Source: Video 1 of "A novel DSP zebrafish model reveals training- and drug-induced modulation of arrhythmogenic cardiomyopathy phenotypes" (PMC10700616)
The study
The authors make stable zebrafish lines mutated in the two desmoplakin genes, dspa and dspb, and examine heart structure and function, cell signalling, and the effects of exercise and drugs in larvae and adults.

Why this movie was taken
It is part of the measurement of heart size and function with the pyHeart4Fish imaging software. The file label in the frames ("M-wt0007.avi") indicates a wild-type control. The signal is most likely EGFP in the heart muscle from the transgene Tg(tg:EGFP-myl7:EGFP), shown in false colour from dark purple (low) to yellow (high); the age is probably 3 days post fertilization, but neither is stated for this movie. There is a single panel. The software labels the ventricle (cyan box) and atrium (red box) and prints an area for each in µm²; the meaning of the inner dashed boxes is not explained. The printed clock runs from 0.01 s to 0.97 s, about 0.01 s per frame. Scale bar 50 µm.

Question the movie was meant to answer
How do the size and shape of the atrium and ventricle change as the wild-type heart beats, as a reference for comparison with mutants?

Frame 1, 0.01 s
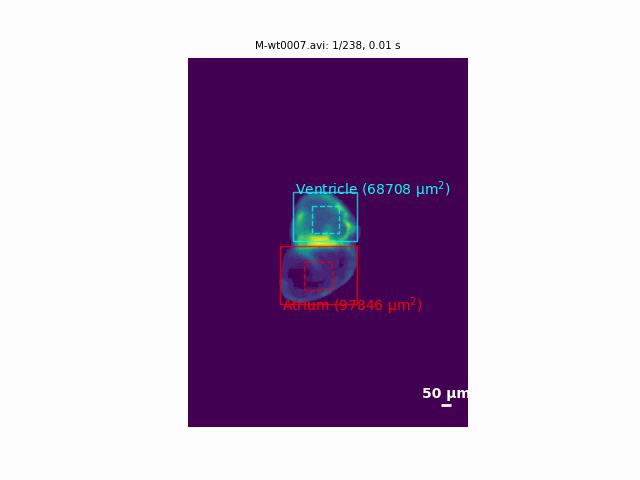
This is a larval zebrafish heart, one atrium pumping into one ventricle, with the signal most likely coming from EGFP driven by the myl7 promoter in cardiomyocytes. It therefore maps muscle, not blood. In such hearts, pacemaker cells at the venous inflow start each beat. The impulse crosses the atrium, slows at the atrioventricular canal, then spreads through the ventricle, so the atrium empties before the ventricle ejects. Desmosomes, anchored by desmoplakin, help hold the cardiomyocytes together under this repeated load. This presumed wild-type heart sets the normal range of chamber motion against which the dspa and dspb mutants can be judged.

The atrium has a broad, rounded, dim wall and a printed area of 97,846 µm² against 68,708 µm² for the ventricle. By the scale bar the ventricle would be about 300 µm wide, which seems large for a larva; the software takes its pixel size from the user (PMC10126419), so I would trust relative change more. The ventricle's brighter rim fits a thicker muscle wall seen edge-on around a dimmer lumen. The strongest band, at the chamber junction, probably reflects overlapping or edge-on muscle near the canal rather than higher myl7 activity. The atrium is the larger chamber, but one frame cannot show whether either chamber is filling or shortening.

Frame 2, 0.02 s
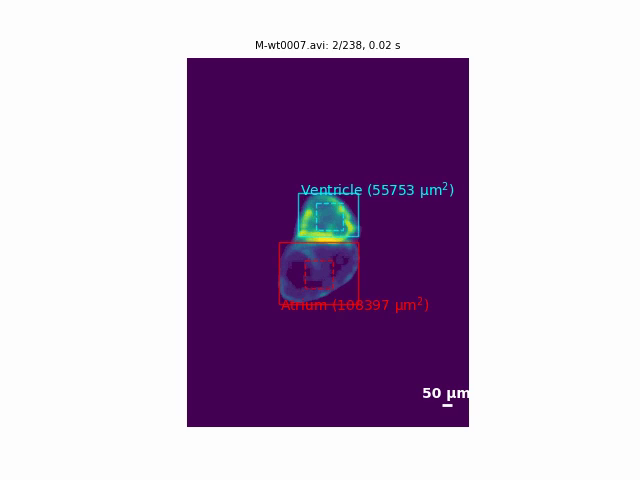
The ventricle is contracting while the atrium fills. The ventricle's printed area falls from 68,708 to 55,753 µm² (about 19%), and its rounded outline narrows toward a dome, with the base and one side wall drawing inward while the far end barely moves. Its wall brightens, probably because shortening cardiomyocytes thicken and pack their EGFP into less area, since one frame interval is far too short for new protein. The first frame was therefore already close to, or within, ventricular ejection.

As the base is drawn into the ventricle, the atrium extends after it and grows about 11%, to 108,397 µm². Its thin wall is presumably relaxed and stretched by venous return, perhaps helped by the moving base. Opposite phases fit the known delay at the atrioventricular canal. The printed areas follow the rectangular boxes, so they overstate the true chamber area.

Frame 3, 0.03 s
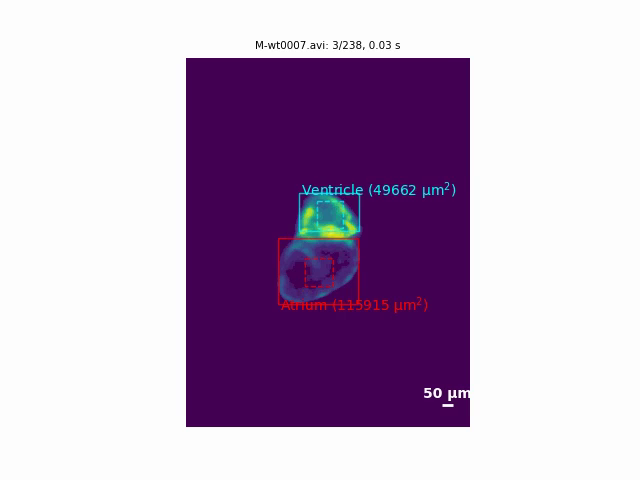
The ventricle is still ejecting, but its shortening is slowing. Its printed area falls another 11%, to 49,662 µm², about half the loss of the previous step. Nearly all of this comes from the base moving toward the far end, while the chamber's width hardly changes, so the shortening seen here is now mainly lengthwise. The muscle at the middle of the base forms a thicker, brighter mound that pushes into the ventricle. Contracting cardiomyocytes are probably bunching there, though tissue folding in around the canal would look similar.

The atrium gains 7%, to 115,915 µm², almost entirely on its ventricular side, while its opposite wall stays put. This supports the idea that the descending base stretches a relaxed atrium and helps draw in venous blood. However, the software's dividing line moves with the base, so the two area changes are not independent. The faint areas within the atrium grow only in proportion to the chamber, so they show that its muscle is still relaxed but not that its wall is being stretched thinner.

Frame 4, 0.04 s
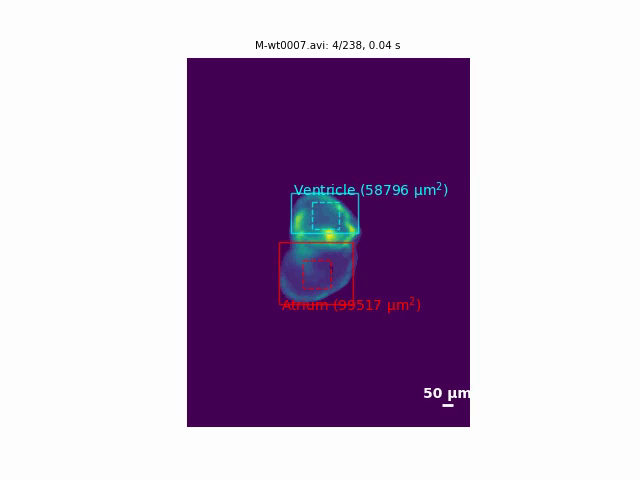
The ventricle has switched from ejecting to relaxing and refilling, while the atrium starts to contract. The ventricle's printed area rises 18%, to 58,796 µm², mostly by one side wall springing outward; its base moves only slightly back, and the far end stays put. Its wall dims and the mound at the base shrinks to a narrow spot, as expected if cardiomyocytes are lengthening and thinning. The faster recovery in width suggests elastic recoil as well as filling.

The atrium's faint gaps almost disappear as its muscle signal rises and becomes more even, strongest toward the canal, which probably means its cardiomyocytes are starting to shorten and thicken. The ventricle dims at the same moment, so an overall change in display brightness would not explain this. The atrium's printed area falls 14%, to 99,517 µm², but part of its wall now lies outside its box and the outline itself shrinks only about 7%. Passive emptying could also contribute. A reversal within 10 ms would be very abrupt for a larval heart, so the clock may not give true timing.

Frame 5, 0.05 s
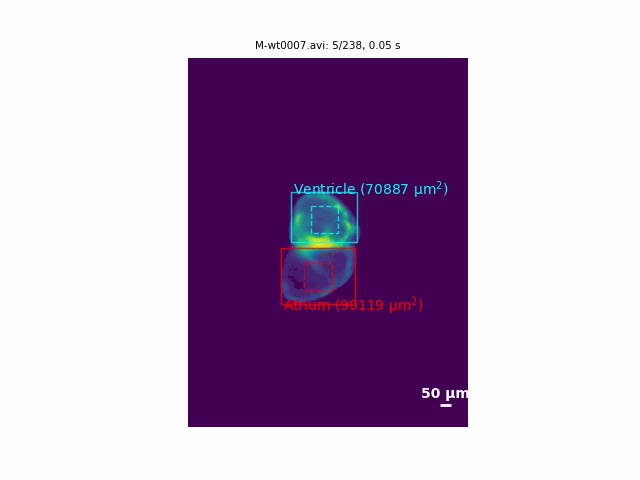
The ventricle has gone on filling, now mainly by lengthening, and is at or near its fullest. Its printed area rises 21%, to 70,887 µm², slightly above its value in the first frame, as the base moves back toward the atrium while the width and far end hardly change. Recovery therefore came first in width, then in length. The narrow bright spot at the base becomes a broad band, probably as folded muscle around the canal flattens and is seen edge-on, overlapping atrial muscle.

The atrium falls another 9%, to 90,119 µm², mostly by losing length at its ventricular end; its far end stays nearly still and its sides draw in only slightly. This fits blood passing into the ventricle as the base returns, probably pushed by the atrial contraction suspected in the previous frame. Faint gaps reappear and the atrial muscle dims although the chamber is smaller. Size alone therefore does not set the gaps; they may follow the state of the muscle, with the atrium already beginning to relax.

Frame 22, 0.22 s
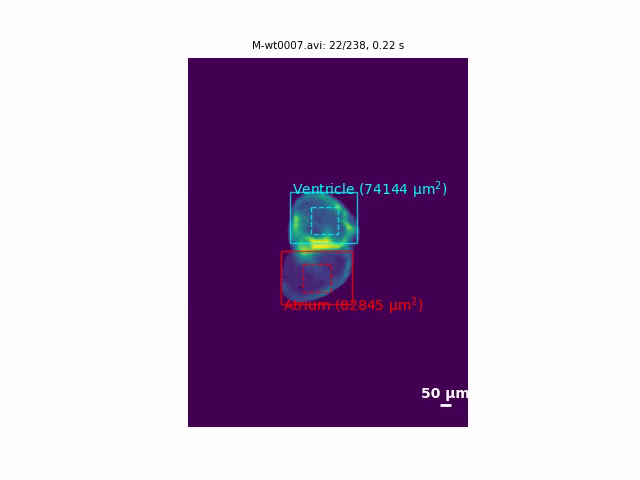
The heart has kept the same beat over several cycles, with no lasting change in shape or signal. It is again caught near full ventricular filling, at almost the same phase as the previous note but slightly earlier and closer to the peak. The ventricle is 5% larger (74,144 µm²) and the atrium 8% smaller (82,845 µm²), with its wall drawn in on one side as well as shortened near the canal and its faint gaps still closed. That narrowing makes active atrial contraction more likely, since a returning base alone would mainly shorten it.

The latest beat repeats the earlier order: the ventricle shrinks to 50,760 µm² as the atrium enlarges, recovers width first, then lengthens as the atrium abruptly empties. Its minimum is within about 2% of the earlier beat's, which suggests regular conduction and contraction.

Each beat spans a little over four frames. Taken literally, the clock gives about 23 beats per second, whereas larval zebrafish hearts usually beat two to three times. The software takes its frame rate from the user (PMC10126419), so the clock probably runs about tenfold short, and the "10 ms" intervals I relied on earlier are doubtful.

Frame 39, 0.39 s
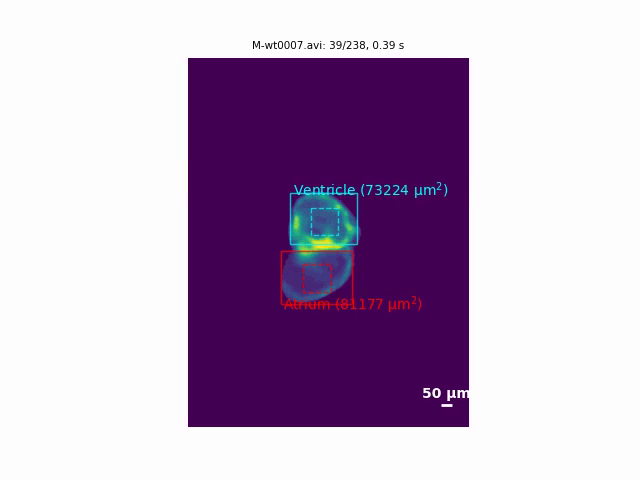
The heart is still beating steadily and returns to almost the same state, close to full ventricular filling: the ventricle is within about 1% of its last value (73,224 µm²) and the atrium within 2% (81,177 µm²). Four beats of about 4.25 frames would fit the 17 frames between these matching states, which suggests a stable pacemaker rhythm and regular conduction. The latest ventricular minimum, 51,378 µm², is also close to the earlier ones, so the muscle shows no visible weakening.

The latest beat separates two steps of filling. The ventricle first widens by about 8% in area while the atrium stays at its largest, 115,057 µm². This favours elastic recoil or a change of shape, and weakens my earlier suggestion that passive atrial emptying contributes at this point. In the same frame the atrial muscle brightens and most of its faint gaps close, so its contraction has probably begun before it loses area. The atrium then loses 29% in one frame as the ventricle gains 33% and its base moves back. Such an abrupt, matched exchange fits active atrial contraction, which in juvenile and adult zebrafish supplies most ventricular filling (PMC5278526), although blood flow itself is not visible here.

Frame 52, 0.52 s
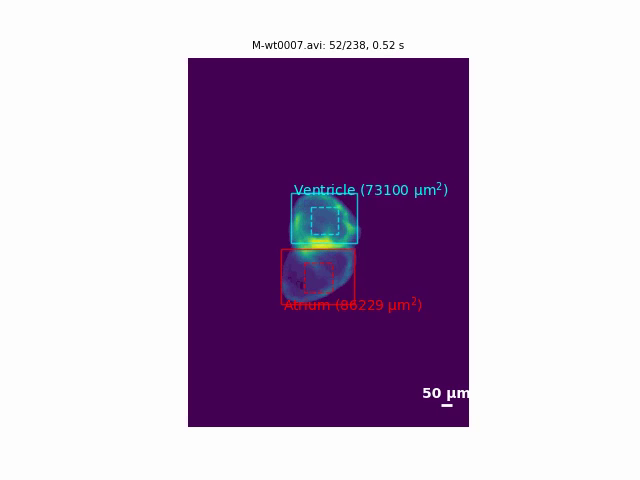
The heart keeps its beat unchanged, and it is again near full ventricular filling. The ventricle matches its last value (73,100 against 73,224 µm²), but the atrium is 6% larger (86,229 µm²), mainly toward the canal. About three beats in 13 frames would place this view slightly later in the cycle, probably as the atrium begins to relax and refill and the ventricle is only starting to shorten, as atrioventricular delay would allow.

In the latest beat, the atrium's printed area falls 8% while the base is still drawn into the ventricle, which widens. Most of that loss is the box cutting into the atrial wall: the chamber narrows a little nearer the canal, but its whole outline shrinks only about 1%. Its muscle nevertheless brightens sharply and its faint gaps close. A returning base cannot explain that, so it strengthens the case for active atrial contraction overlapping ventricular recoil, with the muscle responding before much blood leaves. The ventricular minimum, 49,829 µm², is within 1% of the first beat's, so contraction remains consistent.

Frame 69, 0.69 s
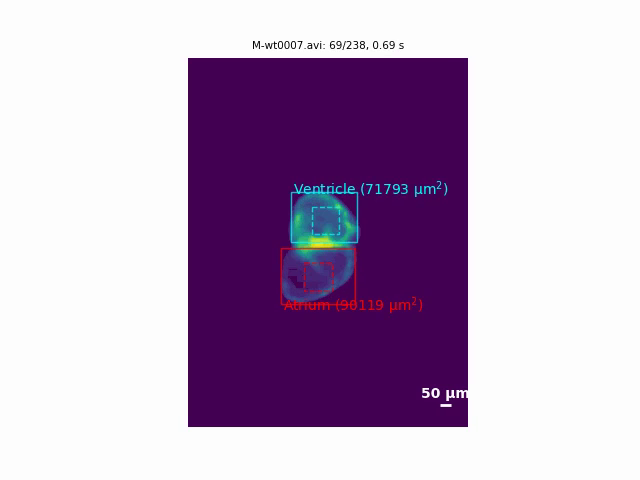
The heart repeats its beat with almost no drift. The latest beat matches the first one recorded, with every chamber area within about 1.5% and the ventricular minimum at 49,363 against 49,662 µm². Fifteen beats over those 64 frames would give about 4.27 frames per beat, the interval already inferred. Such repeatability suggests that the pacemaker, the atrioventricular delay and muscle force all stay stable, and the muscle shows no sign of fatigue, as expected of a reference heart.

The heart is again near full ventricular filling. Compared with the previous note, the atrium is 5% larger (90,119 µm²) and the ventricle 2% smaller (71,793 µm²), probably a small difference in phase: the atrium may already be refilling as the ventricle starts to shorten. The return of faint gaps in the atrial wall fits muscle that has begun to relax.

With about four samples per beat, extremes are often missed. The atrium's largest-to-smallest loss is 23% in this beat but about 33% when beats are pooled.

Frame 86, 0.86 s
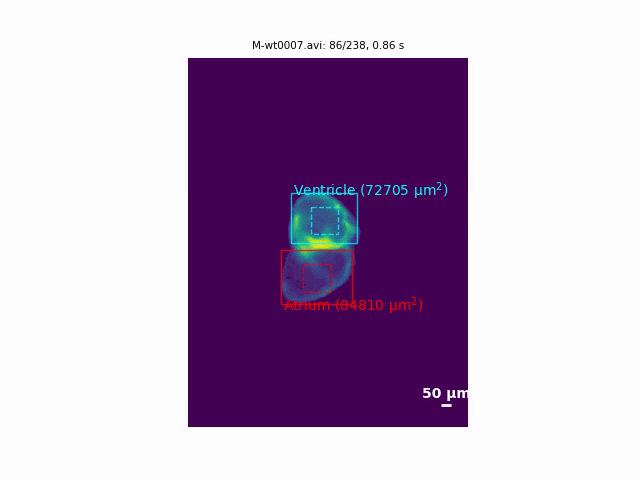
The heart is still beating without visible change, and it is again near full ventricular filling. The ventricle matches 0.69 s within about 1% (72,705 µm²), while the atrium is 6% smaller (84,810 µm²), as expected if it has only just finished contracting. Four beats at the inferred interval span slightly more than these 17 frames, which would place this view slightly earlier in the cycle.

The latest beat again has two-step filling. From a minimum of 49,829 µm², the ventricle first widens while the atrium changes shape without losing area: its box loses 4%, but its outline stays the same. The base then moves back as the ventricle gains 29% and the atrium loses 23%. This fits recoil overlapping the start of atrial contraction, with most filling coming from the atrial push.

The atrium's faint gaps persist while it enlarges, and most of them close in that first step, before the chamber gets smaller. They sit at the background level with a sharp edge, so they probably mark relaxed, thin muscle whose EGFP falls below the display threshold, and their closing an early sign that the atrial muscle is contracting.

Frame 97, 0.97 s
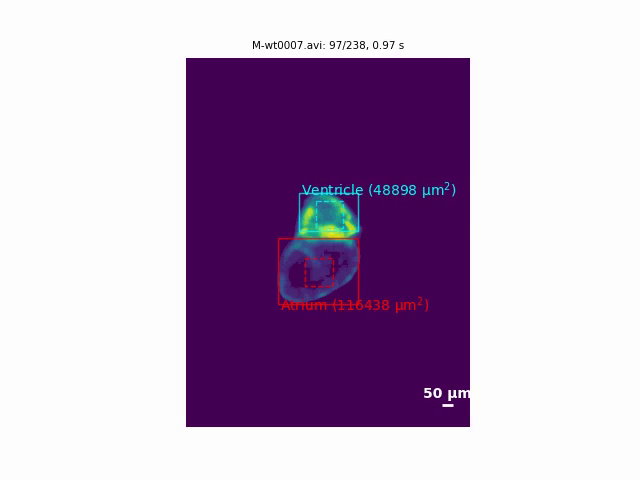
The ventricle is now near the end of ejection, and the relaxed atrium is near full. Compared with 0.86 s, the ventricle has shrunk by a third (to 48,898 µm²) into a narrow, bright-walled dome with its base drawn in, as expected of shortened, thickened cardiomyocytes. The atrium is 37% larger (116,438 µm²). Its faint gaps, absent as it empties, are broad again now, as expected of relaxed muscle. They were already smaller one beat earlier, when the atrium was slightly larger still, so stretch alone does not set them.

In the latest beat the atrium loses 26% as the ventricle gains 31%. The ventricular peak then falls between two samples: by the next one the atrium is refilling and the ventricle has probably begun to eject, so this beat cannot show which chamber turns first.

This view matches 0.03 s within 2% in both chambers. Twenty-two beats over those 94 frames again give 4.27 frames per beat, and a tenfold clock correction would make that about 140 beats per minute, plausible for a larva. Pooled across beats, the boxed areas shrink by about 35% (ventricle) and 33% (atrium), a stable wild-type reference for the mutants.

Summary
The presumed wild-type larval heart works as two coupled pumps in series, with the atrium filling while the ventricle ejects. The signal, probably myl7-driven EGFP, maps cardiomyocytes; blood flow and electrical activity are unseen. In the first beat the ventricle ejects from 0.01 to 0.03 s, narrowing as its base is drawn toward the nearly fixed far end while the atrium enlarges. At 0.04 s the ventricle widens, probably by recoil, as atrial muscle brightens and probably begins to contract. By 0.05 s its base has returned, the ventricle is near its fullest and the atrium has given up area, which fits an atrial push.

The heart repeats this cycle with no visible drift to 0.97 s, or to the end of the file. The kymograph shows about 23 similar strokes, each carrying the base gradually inward and then abruptly back. Beats last about 4.26 frames. When all beats are combined, the ventricle shrinks over roughly two thirds of the cycle and refills in the remaining third. The clock is probably about tenfold short, which would put the rate near 140 beats per minute if no beat is skipped between frames. Regular strokes suggest stable pacing and conduction.

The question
The movie answers this partly. The alternation of the chambers is clear. The ventricle changes from a broad, rounded chamber (0.22 s, 74,144 µm²) to a narrow, bright-walled dome (0.97 s, 48,898 µm²), about 34% smaller. The atrium changes from broad and rounded (0.97 s, 116,438 µm²) to smaller and narrower (0.22 s, 82,845 µm²), about 29% smaller; its extremes across beats differ by about 33%. The frames at 0.01–0.05 s show the order.

The printed areas follow rectangular boxes that can cut off part of the atrial wall, the boundary moves with the base, and four samples per beat miss extremes. Absolute sizes look too large for a 3-day larva; the software takes pixel size and frame rate from the user (PMC10126419). One heart cannot give a normal range or a mutant comparison.

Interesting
1. The ventricle fills in two steps, widening first (0.04 s) and lengthening as the atrium empties (0.05 s). Elastic recoil may precede the atrial push, and poor cell adhesion could alter it. Confidence in the sequence is high, in the mechanism moderate. High-speed light-sheet imaging with labelled blood cells, in wild types and atrial-contraction mutants, would test it.

2. The ventricular base moves like a piston while the far end stays nearly still, and the outline of the whole heart varies by only about 4%, so the chambers mostly exchange area. This may help draw venous blood into the atrium. The motion is clear; its contribution to filling is uncertain. Inflow could be tracked while ventricular contraction is selectively blocked.

3. The atrium's faint gaps follow phase better than size. They nearly vanish at 0.04 s (99,517 µm²) but are present in a smaller atrium at 0.69 s (90,119 µm²), and across beats most of them close while the atrial outline has shrunk only 2–3%. Stretch alone, which I first favoured, therefore does not explain them. They lie at background level, so a display threshold shapes them; crossing it may be an early sign of atrial contraction, or reflect wall orientation or depth. Confidence in the timing is high, in the cause low. Raw intensities, a membrane reporter and calcium imaging, compared with an arrested heart, would separate these.

